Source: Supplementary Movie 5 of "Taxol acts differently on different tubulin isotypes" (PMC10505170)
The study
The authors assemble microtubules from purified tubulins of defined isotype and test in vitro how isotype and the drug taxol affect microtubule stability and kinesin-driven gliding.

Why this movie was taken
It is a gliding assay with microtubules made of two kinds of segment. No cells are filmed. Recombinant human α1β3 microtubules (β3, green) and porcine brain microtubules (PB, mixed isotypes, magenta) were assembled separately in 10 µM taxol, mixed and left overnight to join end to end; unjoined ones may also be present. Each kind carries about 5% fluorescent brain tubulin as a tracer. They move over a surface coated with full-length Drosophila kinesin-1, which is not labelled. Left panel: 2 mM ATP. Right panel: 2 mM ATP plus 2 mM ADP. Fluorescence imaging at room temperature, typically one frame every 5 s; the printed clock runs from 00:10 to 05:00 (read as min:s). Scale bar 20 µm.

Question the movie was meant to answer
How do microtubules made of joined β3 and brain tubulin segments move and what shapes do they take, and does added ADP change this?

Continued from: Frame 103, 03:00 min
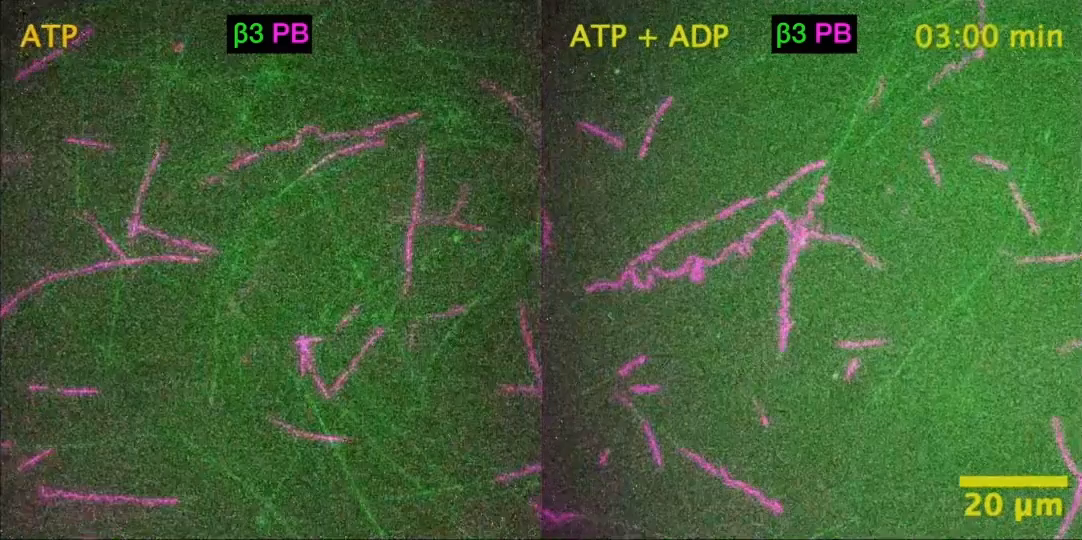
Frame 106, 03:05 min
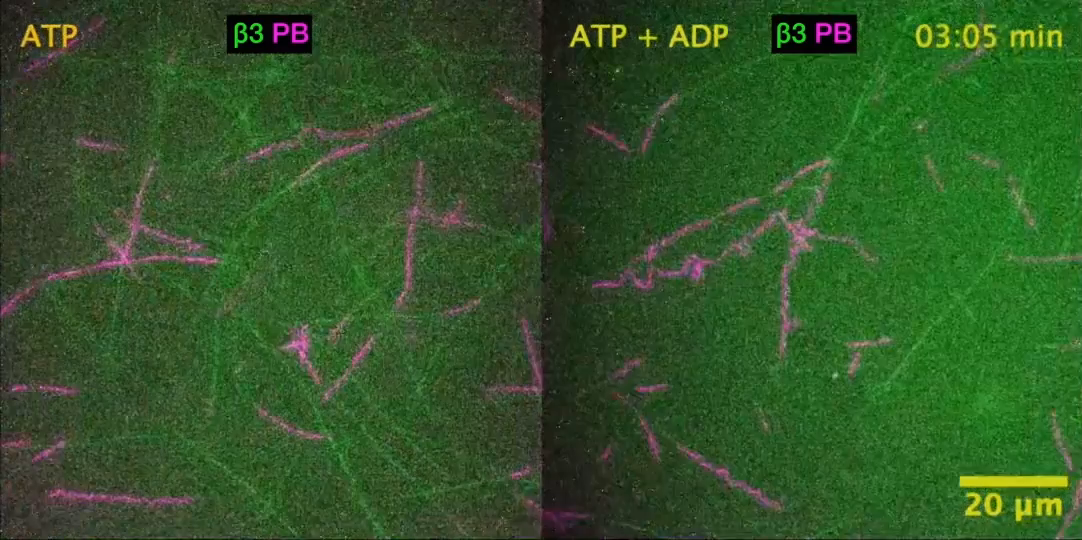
Kinesin-1 under ATP now pulls the slack out of one filament: the lower-left rod's front advances about 3.5 µm in 5 s and its rear only about 2 µm, as the small knot at its rear straightens. The long rod's kink also flattens in place while its tip slides nearly 3 µm. Both support elastic bends at locally held spots rather than permanent isotype joints.

Filaments also keep crossing independently. The upright rod on the left slides onto the long curved one, making a star of overlapping rods, while the central V opens as its arms part. β3 threads near them look sharper and keep their lines; at the slower β3 pace, sliding along those lines would be hard to see in one 5 s step.

With ADP, motors move rods only about 1–2 µm. A short rod rejoins the horizontal rod beyond the cluster, as passing contacts would. The wavy arm stays buckled. Brain signal dims panel-wide, probably from focus or illumination, so the small fading rod cannot be called detached.

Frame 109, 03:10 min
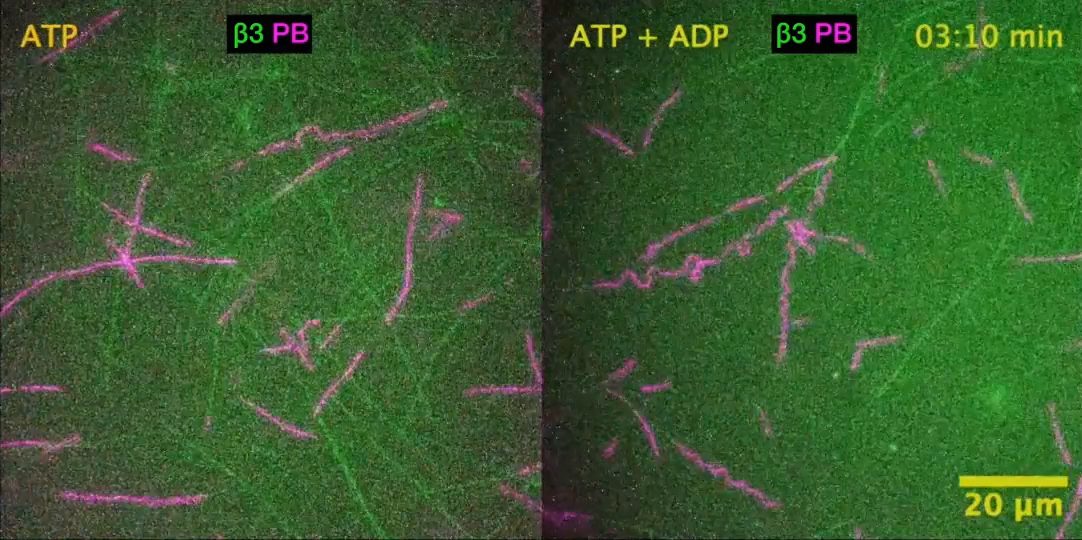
Kinesin-1 under ATP unpacks the central star: within one 5 s step the compact focus opens into arms pointing different ways, so it was several overlapping brain rods, each driven along its own polarity. On the left, a diagonal rod slides about 3 µm across the upright one while the long curved filament's tip advances a similar distance beneath them, again without dragging each other.

The long rod's kink is rounded again at the same spot as its front moves about 2.5 µm. It therefore has not straightened out as I suggested, though it still looks like a locally held bend. Just below, an oppositely gliding rod shifts about 3.5 µm along a β3 thread that continues from its leading end. This could be a joined β3 segment, but a rod sliding along a stationary β3 thread fits equally well.

With ADP, slowed motors move rods about 1–2 µm and the wavy arm stays buckled. The small faded rod is still present as brain signal recovers, so it had not detached.

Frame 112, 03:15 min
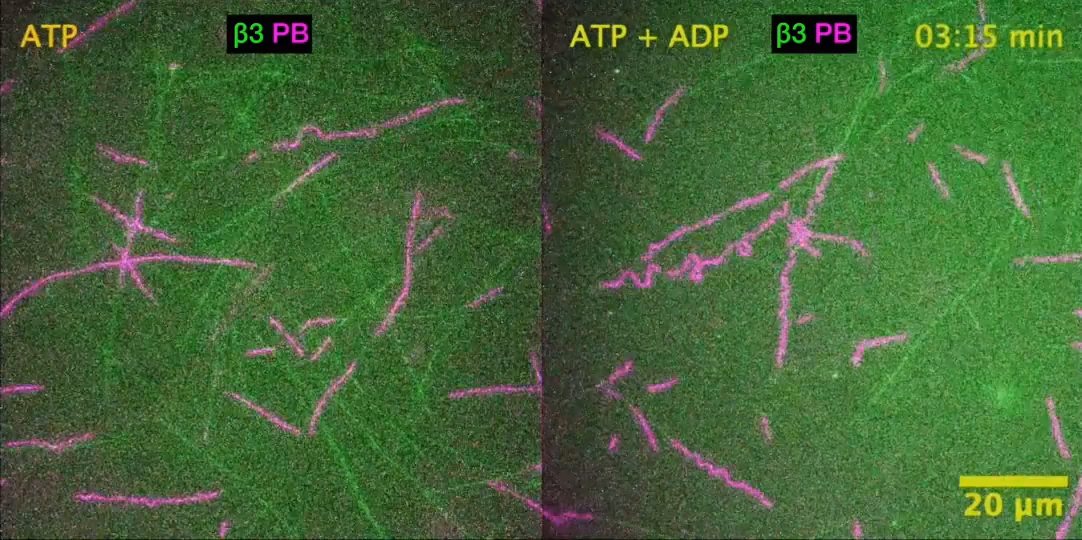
Kinesin-1 under ATP finishes separating the central star: its arms become four distinct short rods, confirming overlap. On the left, the upright rod slides about 3.5 µm one way and its front bends as it crosses the long curved filament, while the diagonal rod slides about 3 µm the other way, so neither drags the other. The lower-left rod moves about 2.5 µm at both ends, suggesting its slack is now taken up.

The long rod's kink stays put as its tip advances about 3.5 µm, again favouring a local hold. The rear of the oppositely gliding rod moves over 2 µm, but its front fades without clearly advancing into the β3 thread, so the case for a joint there is no stronger.

With ADP, slowed motors move rods about 1–1.5 µm. A side rod clears the cluster's vertical arm, so it was a contact. The wavy arm's coils shift slightly but remain buckled. Brain signal brightens along existing paths, probably from focus.

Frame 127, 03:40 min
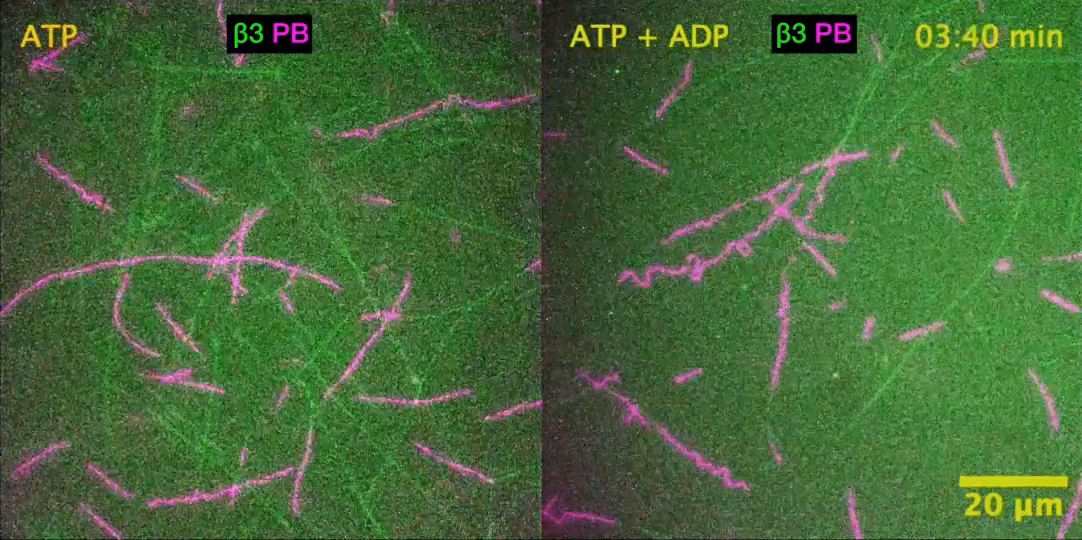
Kinesin-1 under ATP finishes dismantling the left-hand star, whose members slide off separately. The upright rod clears the long filament by about 15 µm in 25 s (0.6 µm/s), its rear following its turning tip into a smooth arc. The oppositely gliding rod loses support as a joint candidate: ahead of it, a faint filament sharpens into an upright brain rod moving the other way, and the two cross without pulling each other.

The long rod's kink stays in place until the rear passes, while a second bend holds farther forward as filament feeds through. Fixed surface sites therefore explain these bends better than isotype boundaries.

With ADP, slowed motors move rods about 4–7 µm. The cluster's vertical arm separates, and the hooked pair parts. The wavy arm's outer end slides about 3–4 µm toward the cluster and its front also creeps forward, while its main coils stay at the same places on the surface. Filament is therefore feeding slowly through the coils, not simply being compressed between a moving rear and a fixed front. β3 threads mostly keep their paths.

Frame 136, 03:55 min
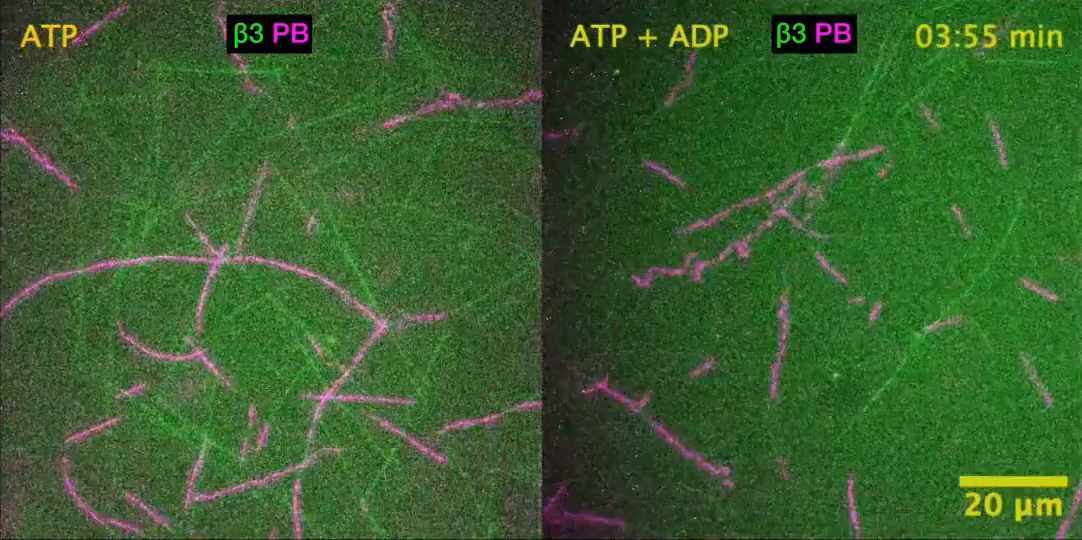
Kinesin-1 under ATP keeps the long curved microtubule gliding at about 0.7 µm/s, its tip advancing about 10 µm. That tip now meets the rear of a diagonal brain rod and looks joined to it, but the rod has slid away about as far on its own line, so this is a new contact. At the crossing on the long filament, the star opens as its members glide off in opposite directions. A curved rod below advances about 9 µm at both ends while its front turns, so motors are steering it without compressing it. The upper long rod's rear passes its old kink, yet the forward bend stays fixed, again favouring a local surface hold.

With ADP, slowed motors move rods about 3–4.5 µm. One brain rod slides across the β3 arc and its rear clears it without dragging the arc, arguing against a joint there. The wavy arm's outer end creeps about 2.5 µm toward the cluster with its coils intact. Brain signal flickers panel-wide, so the dimmer arms do not establish detachment.

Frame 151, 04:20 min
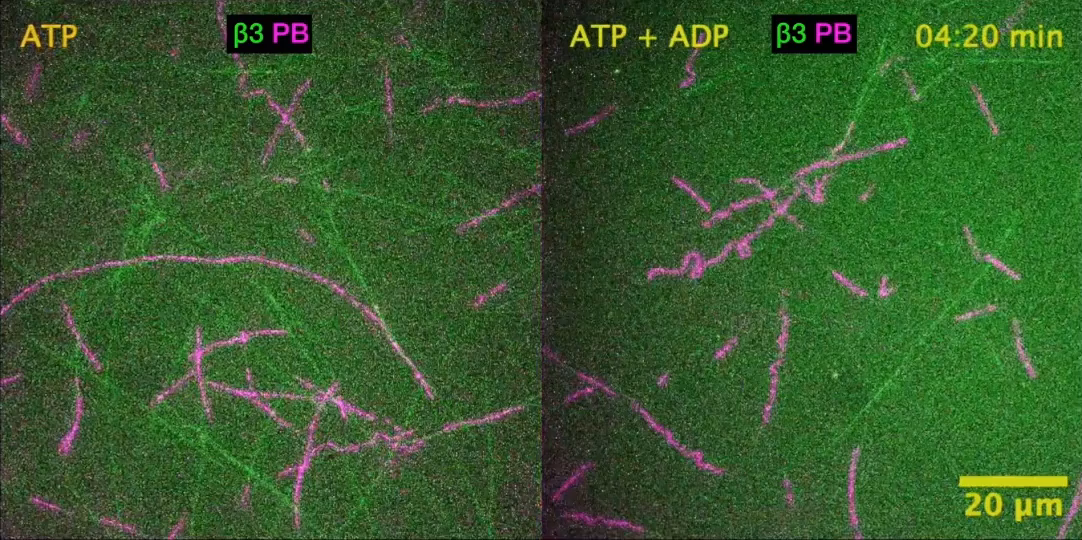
Kinesin-1 under ATP keeps the long curved microtubule gliding: its tip advances about 17 µm in 25 s (0.67 µm/s) while its body stays on the same arc. That tip runs past the end of the diagonal β3 thread without dragging it, arguing against a β3–brain link there. The crossing rods slide off; the upright one then joins the curved rod and a newly arriving short rod in a fresh star. Near the inner edge, a lower rod keeps gliding, but its front turns zigzag as it enters the crossing filaments. Motors are probably pushing it against transient resistance there, since no β3 segment is visible at the bend.

With ADP, slowed motors move rods about 4–7.5 µm. The wavy arm's outer end creeps about 3 µm toward the cluster while one coil swells into a rounded loop. The rear is therefore probably still being pushed toward a front that moves more slowly, as a slower leading β3 segment would cause, while filament goes on feeding through coils that stay in place. Two rods meet in a new V.

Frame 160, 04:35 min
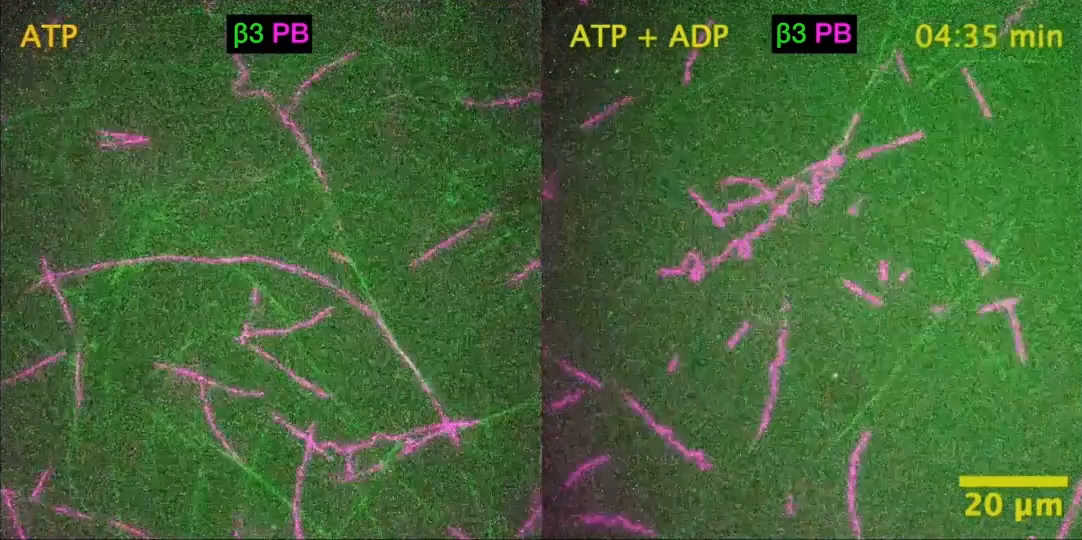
Kinesin-1 under ATP feeds a zigzag brain microtubule near the top of the field through bends that stay in place: its rear comes forward about 10 µm and its tip slides about 9 µm in 15 s (0.6 µm/s), again favouring local holds. That tip follows the diagonal β3 thread, whose signal reaches a similar distance farther along the long curved filament. These matched shifts could be a brain–β3 filament gliding as one, but stationary β3 coming into better focus beneath brain rods would look the same.

The long filament's tip advances about 8 µm onto the lower zigzag rod and crosses it. That rod's rear advances about 9 µm while its bends persist, so it may still be compressing.

With ADP, slowed motors move rods about 3–4 µm. The upper rod slides clear of the cluster, revealing another contact, while two separate rods meet in a corner. The wavy arm's outer end creeps about 2.5 µm inward and its coils remain crumpled, supporting continued buckling.

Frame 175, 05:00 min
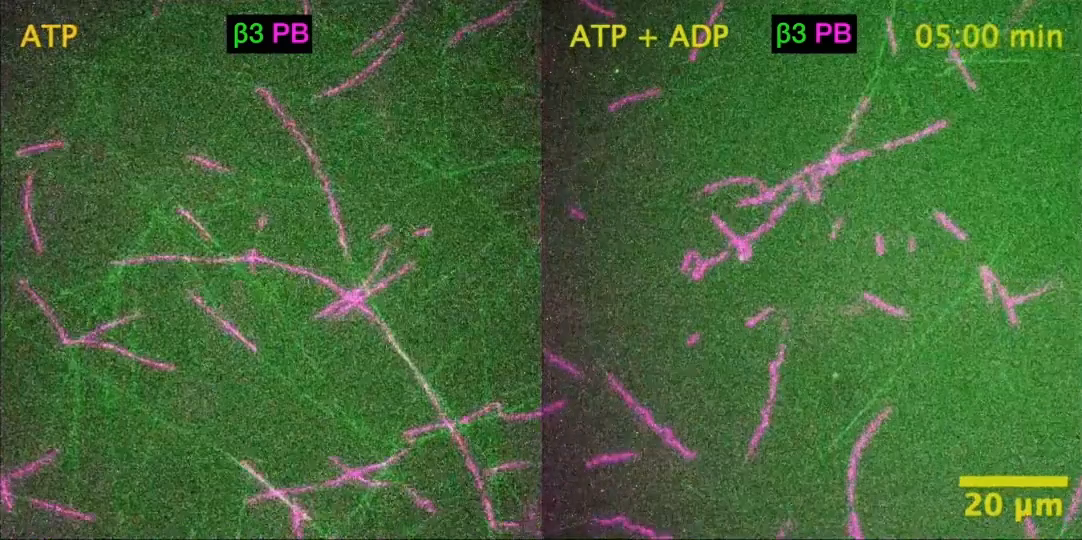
Kinesin-1 under ATP draws two zigzag brain microtubules out of their bends. The upper one straightens as its rear leaves the zigzag while its tip advances about 12 µm in 25 s; the lower one's rear slides about 13 µm and its waves disappear. The bends were elastic and locally held, so the continuing compression I suggested for the lower rod looks wrong.

The long filament's tip advances about 19 µm, while the far end of the β3 signal along it gains only about 5 µm, favouring a separate β3 thread underneath, slow or nearly still, over a joint with that filament. Likewise, a curved brain rod below glides about 16 µm along a β3 path without clearly displacing it. Oppositely gliding rods meet on the long filament in a new star.

With ADP, slowed motors move rods about 4–7 µm, and the wavy arm's outer end creeps inward into a tighter coil, consistent with continued buckling. Over the movie, the best moving β3–brain joints are the brain-tipped β3 thread and the paired rods under ATP, and the wavy arm behind its β3 thread with ADP.

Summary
Surface-bound kinesin-1 uses ATP to step toward microtubule plus ends, pushing filaments forward minus-end first. With ATP alone, brain-tubulin microtubules glided at about 0.6–0.7 µm/s from 00:10 to 05:00, short and long alike. Corners, stars and crosses repeatedly formed and came apart, as at the left-hand star (03:15, dispersed by 03:40), so most were overlaps. Some filaments fed through elastic bends that stayed fixed on the surface, such as the long rod's kink (02:35–03:40), probably local holds. Some β3 threads also glided, at roughly 0.3–0.4 µm/s, about half the brain pace, while an upright one (00:10–01:15) stayed put.

With added ADP, straight brain microtubules moved at about 0.2 µm/s and the β3 bundle at about 0.12 µm/s. ADP-bound kinesin binds microtubules weakly [PMC4924600], so slower stepping is expected. The starburst gradually lost arms. One arm became wavy by 00:45 and stayed crumpled; a β3 thread continued from its front, which crept forward at only about 0.1 µm/s.

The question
The movie answers this in part. ADP slowed both isotypes about threefold without stopping them. Three kinds of probable joined filament moved as one. Under ATP, a β3 thread with a small brain tip in front slid straight at about 0.44 µm/s (01:25–02:20), between the two pure speeds. Two brain rods with β3 filling their 6 µm gap kept 0.63 µm/s (02:15–02:50). With ADP, the wavy arm followed its β3 thread, its front advancing as the β3 receded. Shape therefore fits order: a slower β3 segment in front makes the faster brain segment behind it buckle, whereas a brain segment in front, or a short β3 insert, leaves the filament straight. The strongest, most lasting buckling was with ADP, but it rests mainly on one filament, and the ATP zigzags (04:20–05:00) had no proven joint, so the movie alone cannot show that ADP increases buckling. Weak β3 signal, haze and some bleed of brain signal limit every joint call.

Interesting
First, β3 glides more slowly than brain tubulin on the same motors, with or without ADP. Confidence is good for the speed difference, low for its cause: β3 tails, taxol lattice changes or surface binding are all possible. In another assay, recombinant human β3 microtubules reached 0.65 µm/s on native KIF5 [PMC4735607], so motor or conditions may matter. Single-isotype gliding at several taxol doses, and β3 with exchanged tails, would test it.

Second, brain filaments fed through stationary bends under ATP, and the wavy arm also fed through coils that stayed in place with ADP. Inactive motors or motor-poor patches could hold such bends. Confidence is high for the fixed bends, low for their source. Varying motor density, adding inactive kinesin and mapping labelled motors would test it.

Third, segment order may decide whether a joined filament buckles. Confidence is moderate, because joints are few and the bundle hides the β3 front. Brightly labelled joined filaments with marked polarity, scored for which isotype leads before and after ADP washout, would separate this from entanglement or a pinned front.

